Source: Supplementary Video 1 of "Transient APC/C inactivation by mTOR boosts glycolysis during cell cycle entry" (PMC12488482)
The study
The authors use live single-cell imaging and biochemistry in cultured human cells to ask how the ubiquitin ligase APC/C (with its coactivator CDH1) and glycolysis are coordinated when quiescent cells re-enter the cell cycle.

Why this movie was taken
It follows APC/C activity in a single cell leaving quiescence. MCF-10A breast epithelial cells were starved of mitogens for 48 h, then given full growth medium at the start of the video. Top left, "APC/C degron" (red): a geminin fragment (amino acids 1-110) fused to mCherry, made from a constitutive promoter and degraded when APC/C is active, so it builds up when APC/C activity falls. Top right, "Nucleus" (blue): nuclear marker, probably H2B-mTurquoise. Below, a graph drawn over time: reporter level (red, left axis) and APC/C activity (black, right axis, 0 to 1); the traced cell is presumably the central one. One frame every 12 min, 20x objective, about 32 h. No scale bar.

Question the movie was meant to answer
How does APC/C activity change over time in a cell after mitogen stimulation?

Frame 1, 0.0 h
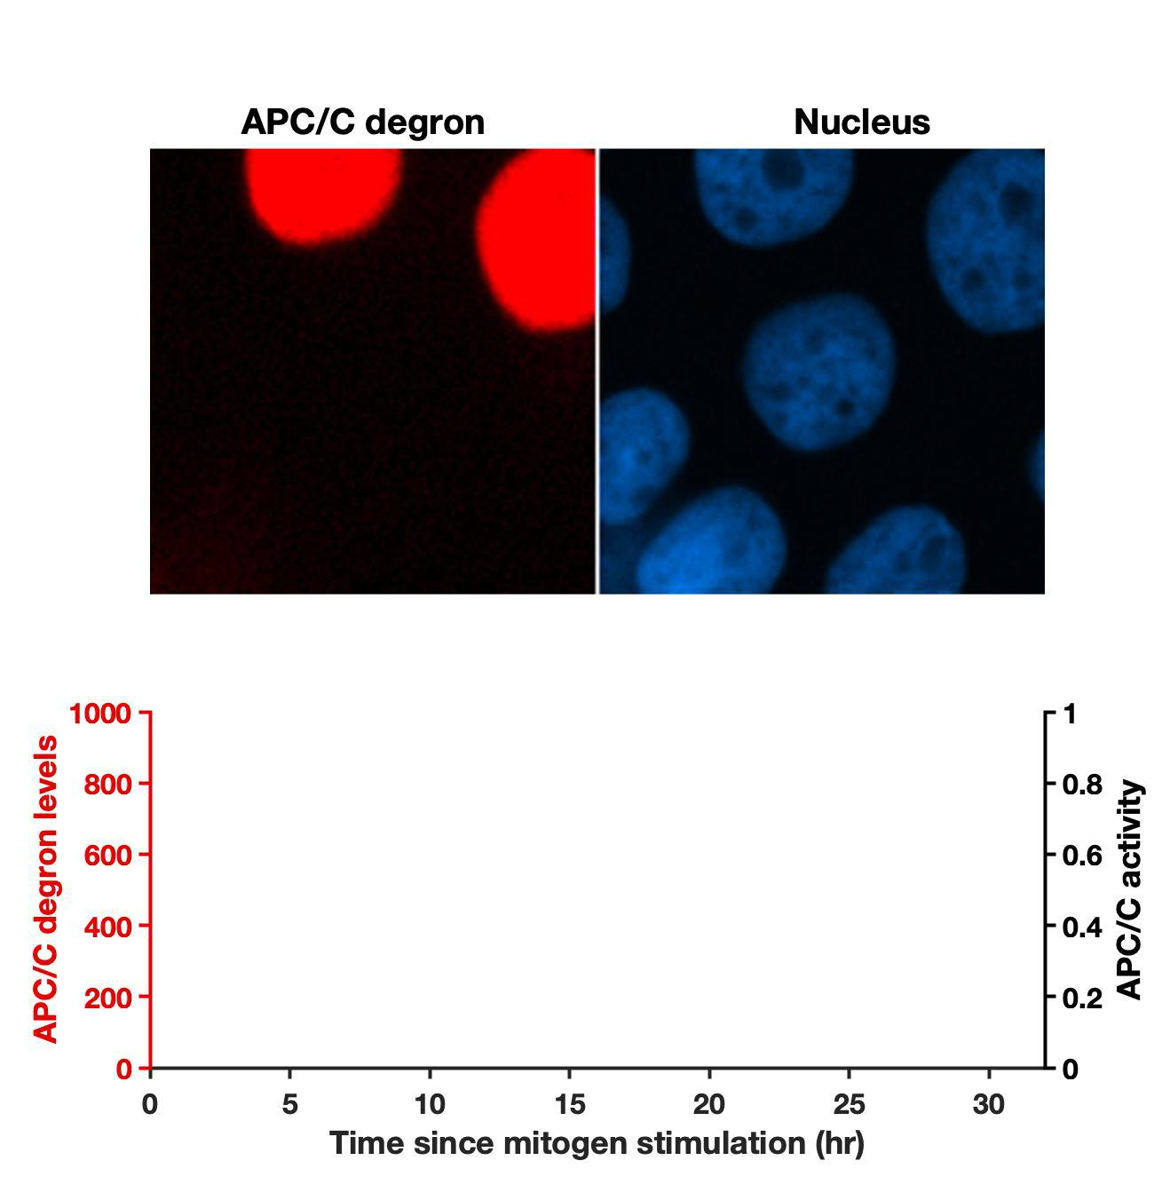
These MCF-10A breast epithelial cells are just receiving growth medium after 48 h without mitogens, and most are still holding APC/C switched on. APC/C is a ubiquitin ligase; with its coactivator CDH1 it marks geminin, cyclins and other S-phase and mitotic proteins for the proteasome, which helps keep a quiescent cell from starting DNA replication. In other work, mitogens act through cyclin D–CDK4/6, E2F, cyclin E/A–CDK2 and EMI1, which together shut APC/C-CDH1 off near S-phase entry. Because the geminin fragment is made constantly, its level reports the balance of synthesis and destruction, so activity is better read from how fast it accumulates than from brightness alone.

The central cell has an intact interphase nucleus with nucleoli showing as gaps in the chromatin marker, yet no detectable degron, so it is destroying the reporter as fast as it is made. Most neighbours are equally dark, as expected for a G0/G1 state. Two neighbours are filled with degron in their nuclei, so their APC/C is already off: they probably escaped arrest and are in S or G2, or stalled there, and the large nucleus of one fits this. The experiment will test when, and how abruptly, the central cell inactivates APC/C.

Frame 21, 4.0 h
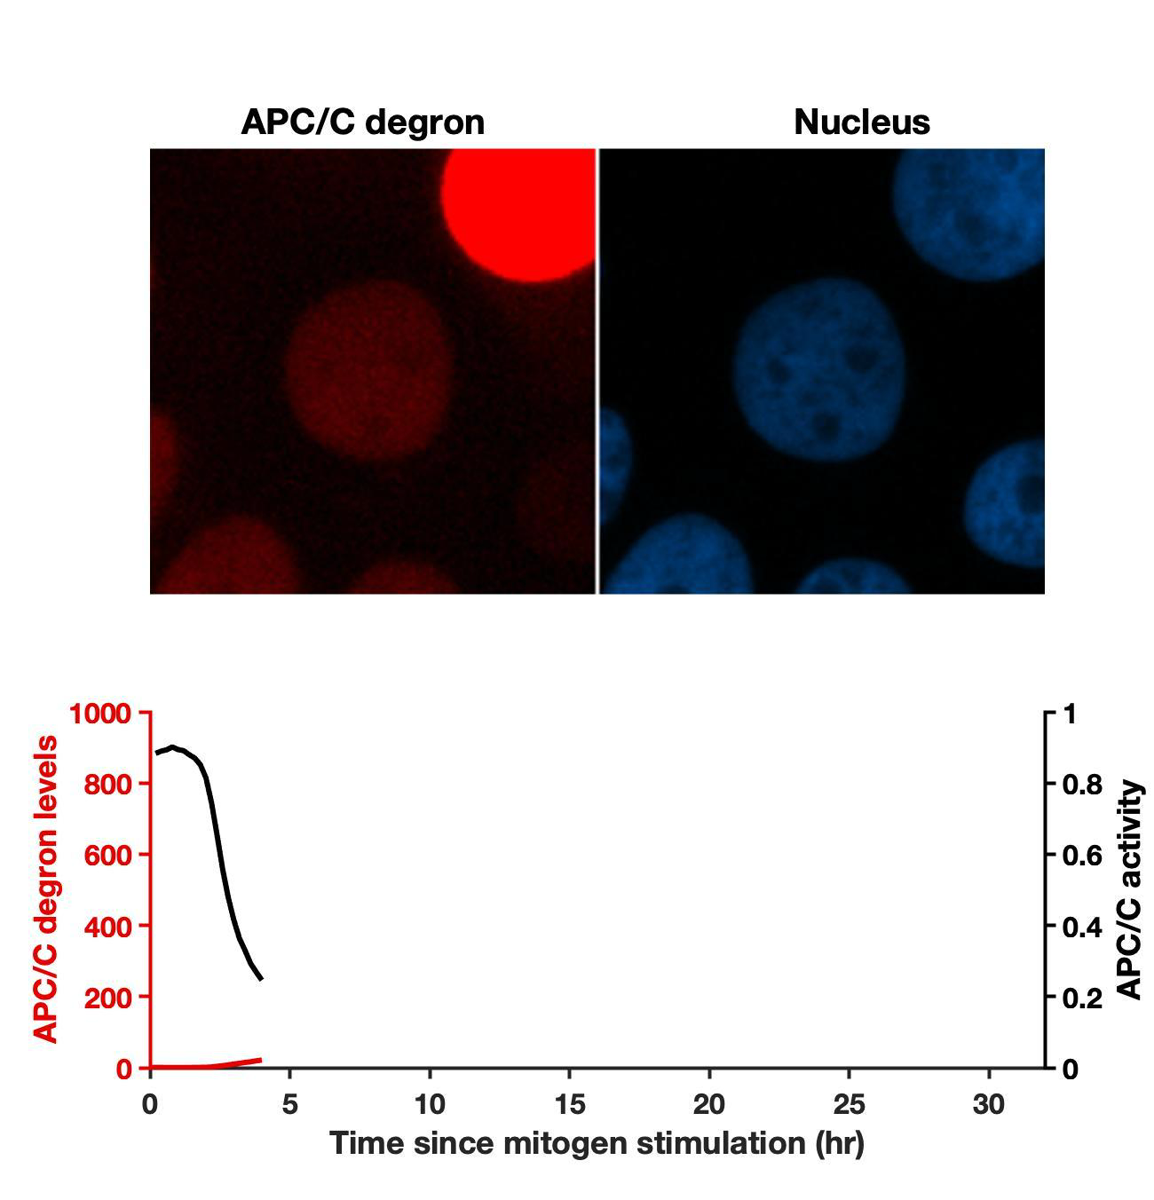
The central cell is switching much of its APC/C off within hours of mitogen arrival, earlier than I would expect for S-phase entry from quiescence. Its calculated activity stays near 0.9 for about 1.5 h, drops steeply from about 2 h, then slows to roughly 0.25 by 4 h. Degron appears faintly in its nucleus at 2.6 h and keeps building, but reaches only about 20 units: destruction has slackened and the pool has just begun to fill. mCherry maturation probably delays this readout slightly.

Several previously dark neighbours accumulate degron at nearly the same time, pointing to a shared mitogen response. The early timing makes the E2F–CDK2–EMI1 route less likely; growth-factor signalling may inhibit APC/C-CDH1 more directly. Mitogen-boosted synthesis of the reporter could contribute and exaggerate the calculated drop.

The central nucleus also enlarges and its nucleoli become fewer and more distinct, consistent with renewed growth. Nothing yet shows DNA replication or a permanent commitment.

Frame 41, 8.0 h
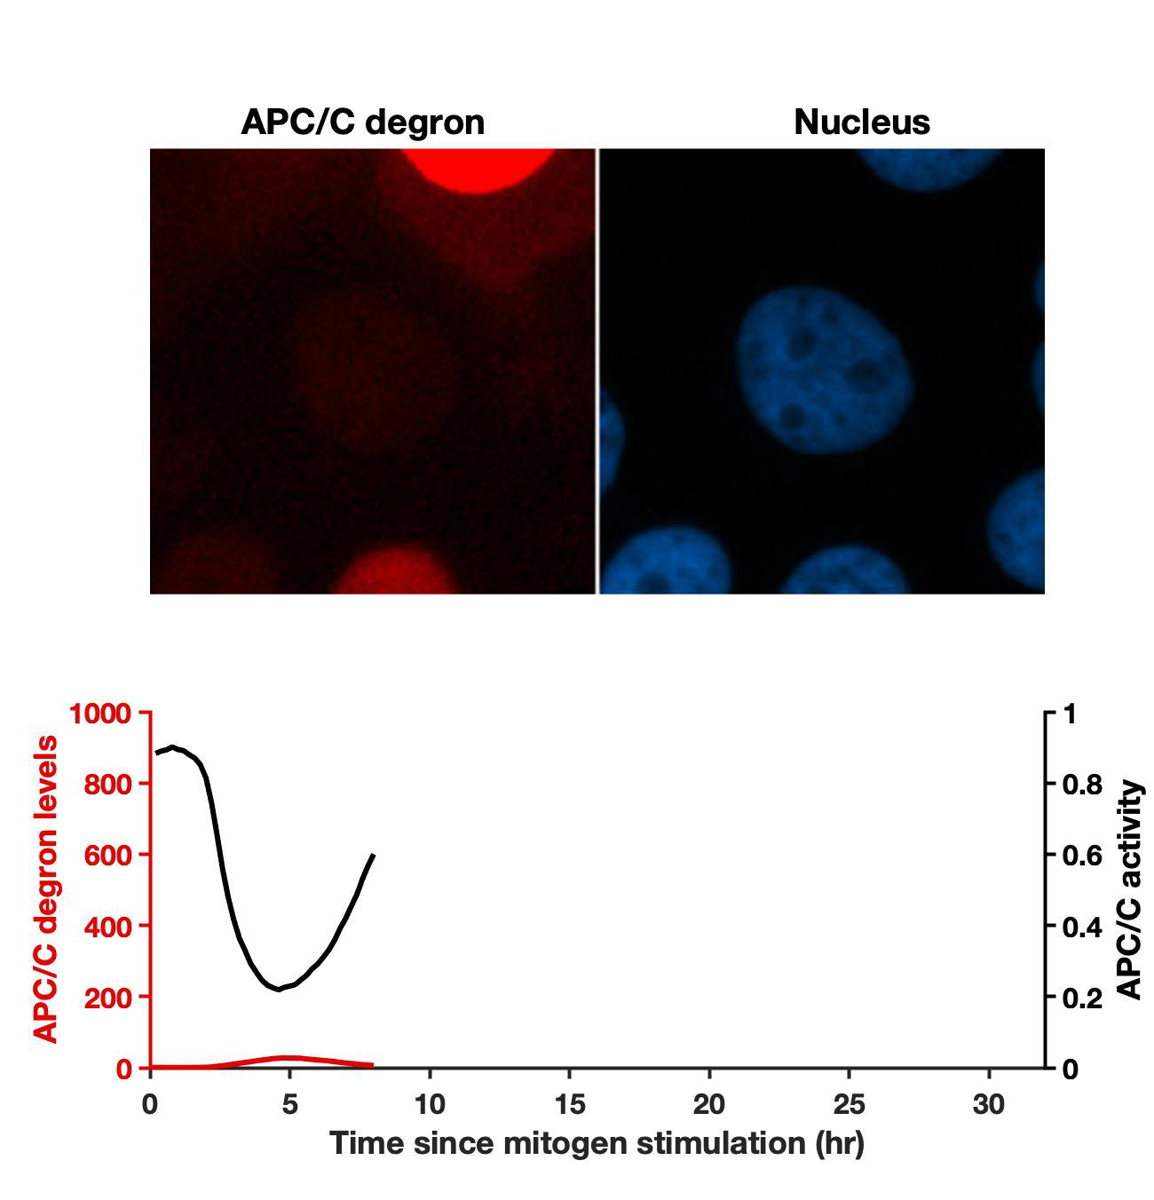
The central cell is switching APC/C back on without having divided, so the early inactivation was partial and reversible rather than a commitment to S phase. Its activity bottoms out near 0.22 at about 4.6 h, then climbs ever more steeply to about 0.6. Degron peaks at only about 30 units near 5 h and almost disappears by 8 h. The nucleus stays intact, so this is not the APC/C activation of mitosis.

A shrinking pool means destruction again exceeds production. Because destruction never fully stopped, fading synthesis could speed the loss, so the calculated recovery need not be entirely renewed APC/C activity. Neighbours to the lower left and right lose their early degron over the same hours, so the rebound is shared, but the one just below keeps accumulating it, so cells respond differently and that one may be staying inactivated.

Probably an early mitogen signal restrains CDH1 by phosphorylation, then adapts, letting phosphatases restore it before CDK2 and EMI1 can hold it off. In other cells APC/C-CDH1 destroys the glycolytic activator PFKFB3, so this dip could briefly favour glycolysis; neither is measured here.

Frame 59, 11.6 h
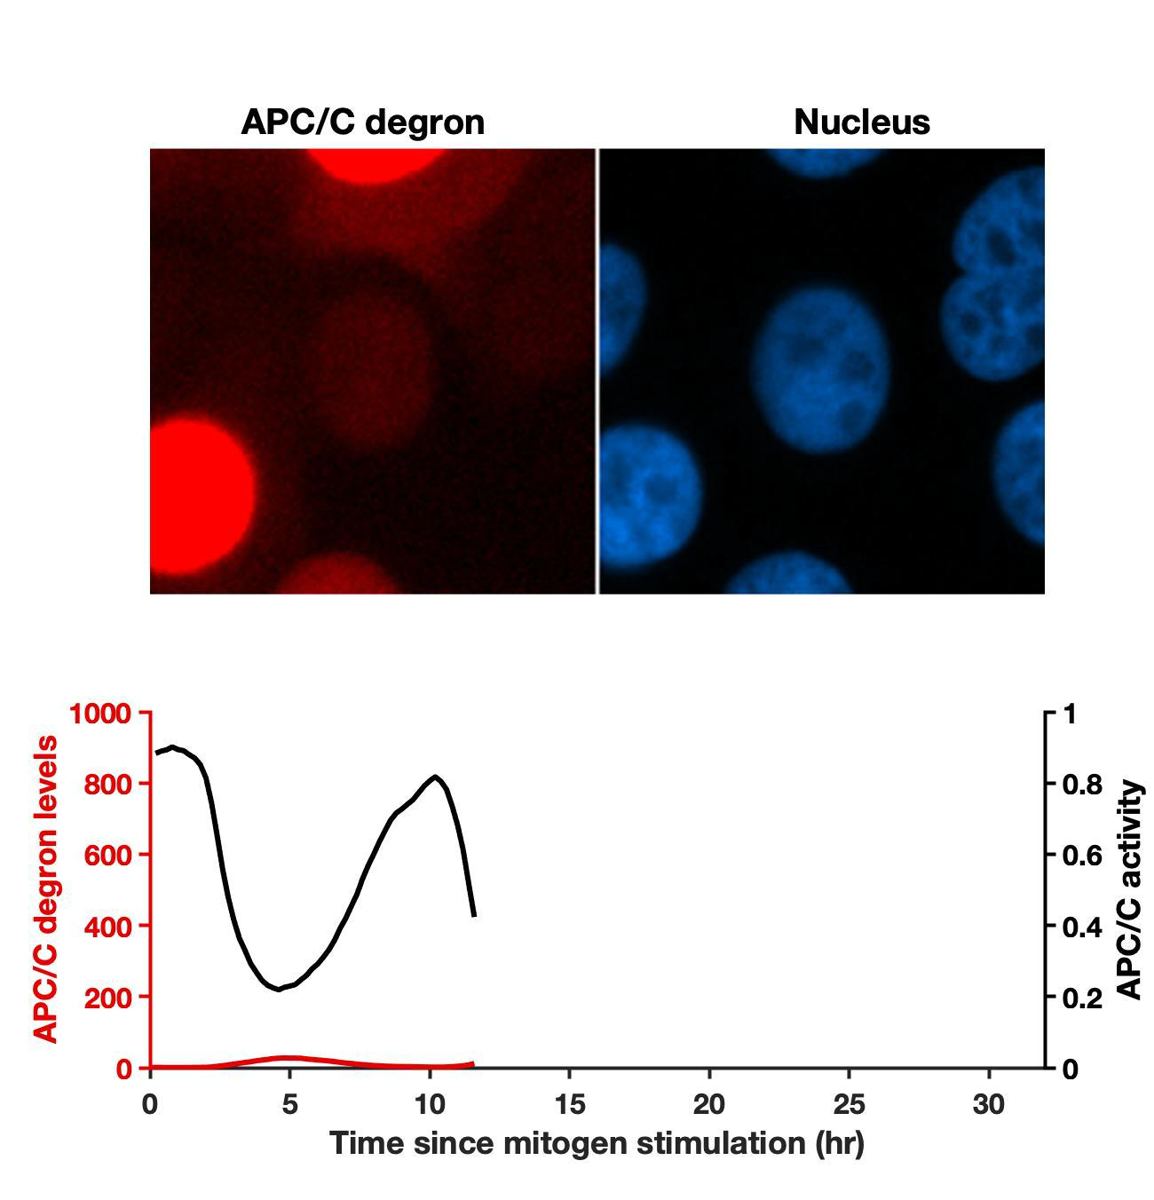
The central cell has restored most of its APC/C activity and is now losing it a second time. Activity climbs to about 0.82 near 10.2 h, just short of its starting level, and the leftover degron is cleared from the nucleus. It then drops to about 0.43 by 11.6 h as degron faintly refills the nucleus. The nucleus remains intact, so both switches happened without mitosis.

This later timing fits the E2F–CDK2–EMI1 route to S-phase entry better than the first dip did. However, the fall is about as steep as the first and the pool is still only around 10 units, so whether it will deepen and hold is not yet known.

The neighbour below and to the left also goes through two waves: it gained and lost a small degron pulse around 4 h, and now fills from faint at 8 h to display saturation by 10 h, far beyond that pulse. A partial dip followed by a full inactivation is therefore not peculiar to the central cell. The neighbour just below stops accumulating near 8.4 h and then holds or slowly loses an intermediate level, suggesting only partial inhibition.

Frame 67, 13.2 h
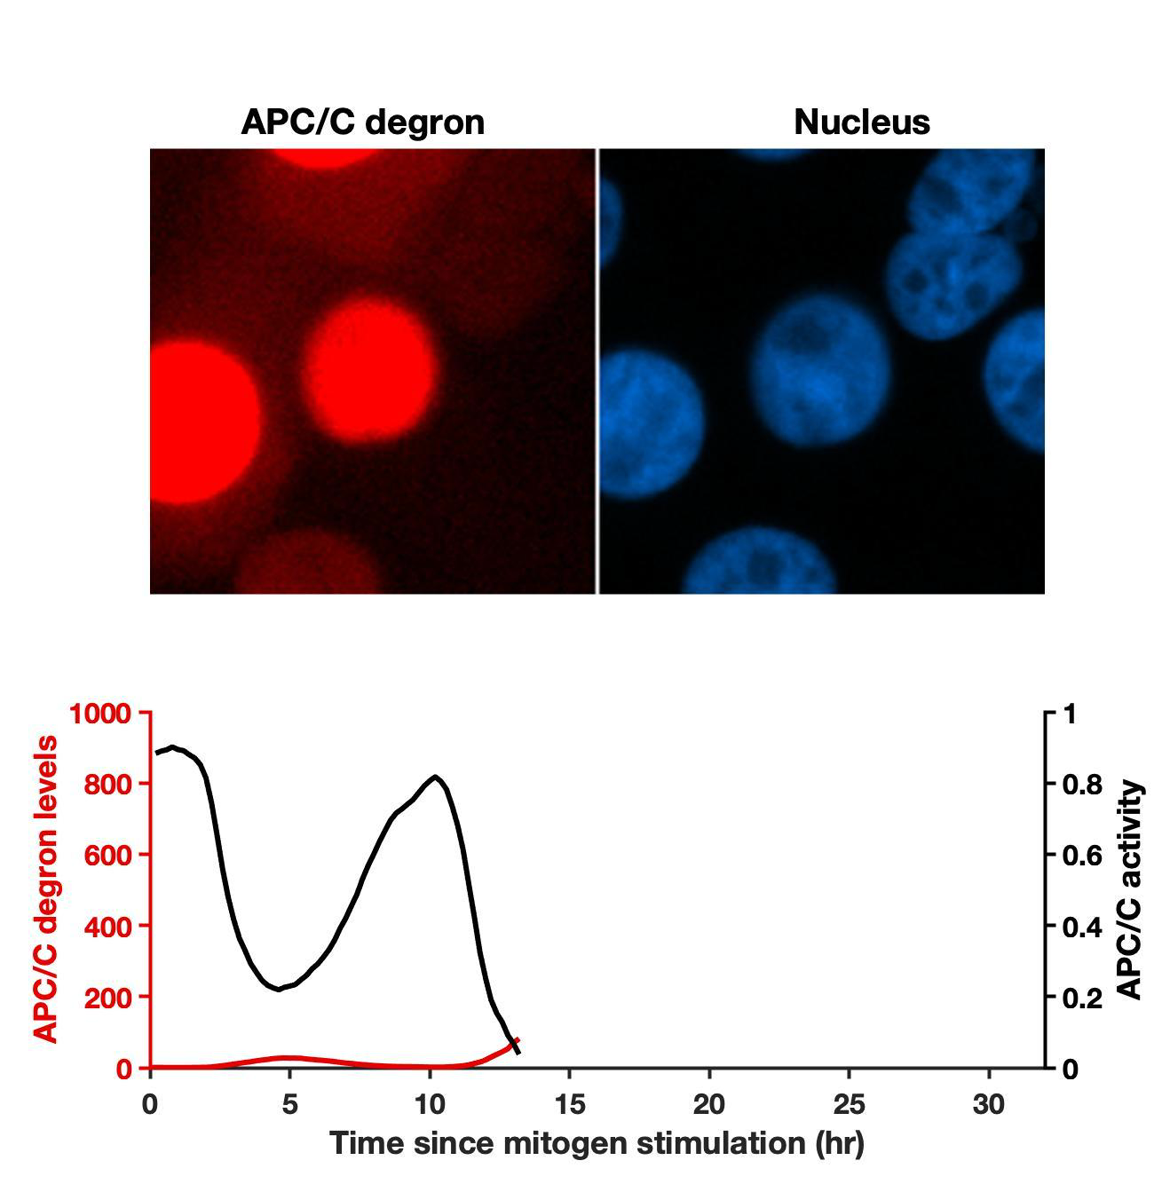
The central cell is now shutting APC/C off almost completely, which answers the doubt left at 11.6 h: this second inactivation is deeper than the first. Its activity passes the earlier floor of about 0.22 near 12.2 h and reaches about 0.05 by 13.2 h, while degron fills the intact nucleus at an accelerating rate to about 80 units, more than twice the first peak. With destruction nearly stopped, the nucleus retains most of what it makes.

This depth fits a self-reinforcing switch. In other work, CDK2 phosphorylates CDH1 and EMI1 blocks APC/C; because APC/C-CDH1 also destroys cyclin A and EMI1, each loss of activity strengthens its inhibitors. The cell is probably at or near S-phase entry, though DNA synthesis is not measured and durability remains to be shown.

The neighbour just below dims rather than holding its plateau, so its APC/C probably retains or is regaining activity, while the one to the left stays saturated.

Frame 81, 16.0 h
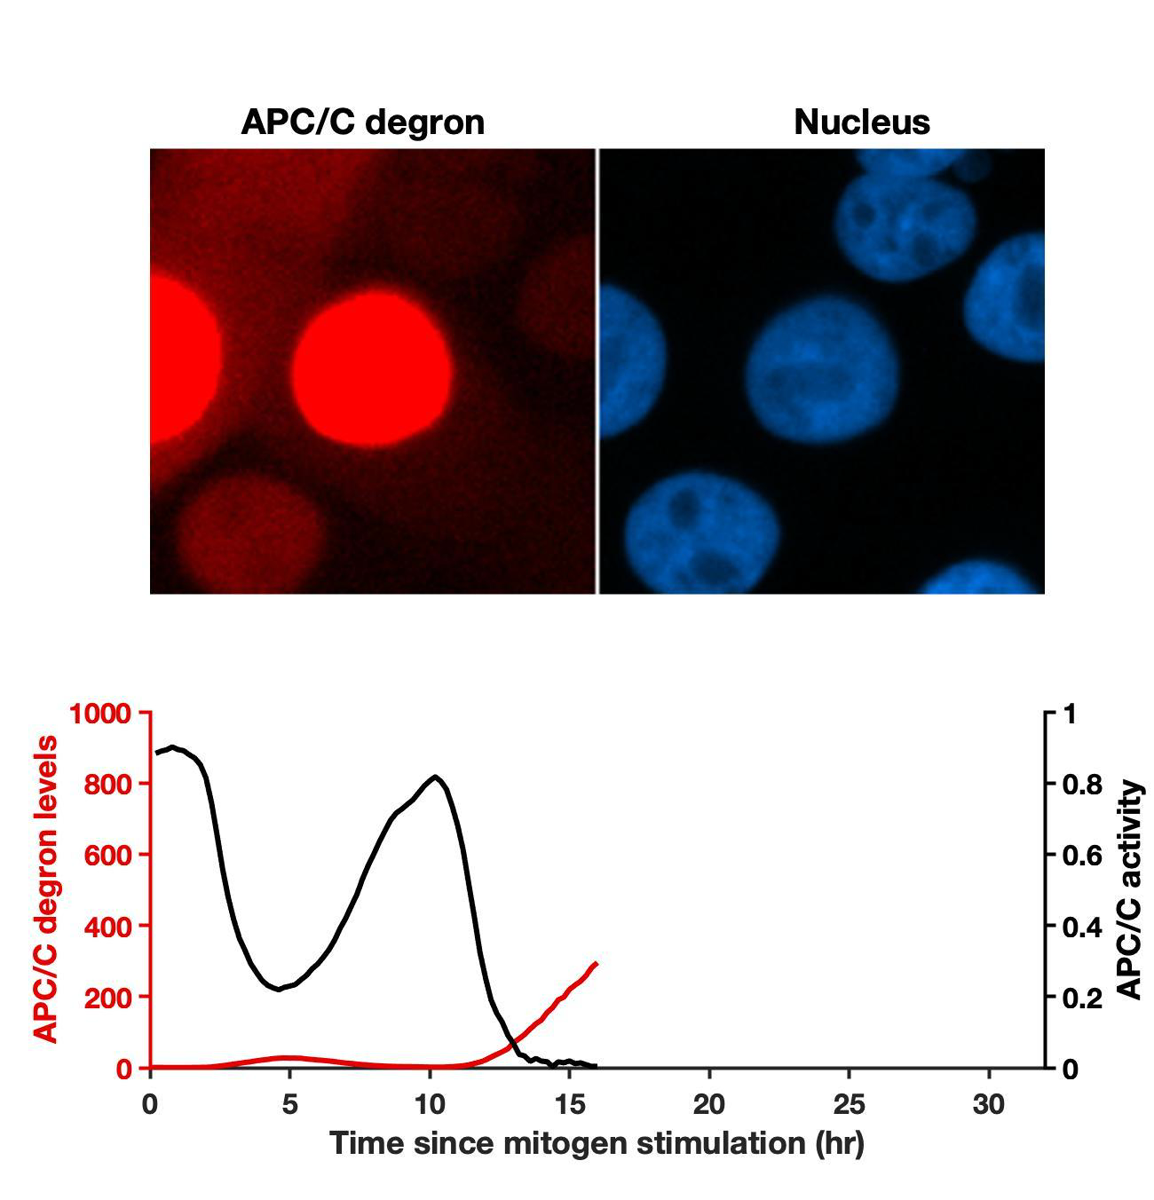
The central cell is now holding APC/C off, which the first dip never did: activity falls to about 0.02 by 13.5 h and stays at or near zero through 16 h, whereas the earlier floor of 0.22 began to reverse almost at once. Degron climbs from about 80 to nearly 300 units in an almost straight line, roughly 75-80 units per hour. That is what a constantly made protein should do once destruction stops, so the slope now approximates the synthesis rate, and the much slower rise in the first dip confirms that substantial degradation continued then.

The hold supports the self-reinforcing CDK2–EMI1 switch, and the cell is probably in S phase. Its nucleus remains intact and interphase, but replication is not measured.

The neighbour just below keeps clearing its degron to a low near 15 h, then reverses and accumulates again, nearly doubling by 16 h, so its partly restored APC/C is weakening a second time. The neighbour to the right, almost clear since its own faint early pulse, begins to gain degron from about 14.5 h. The nucleus above shows only a faint signal, barely above its surroundings, so any inhibition there is slight.

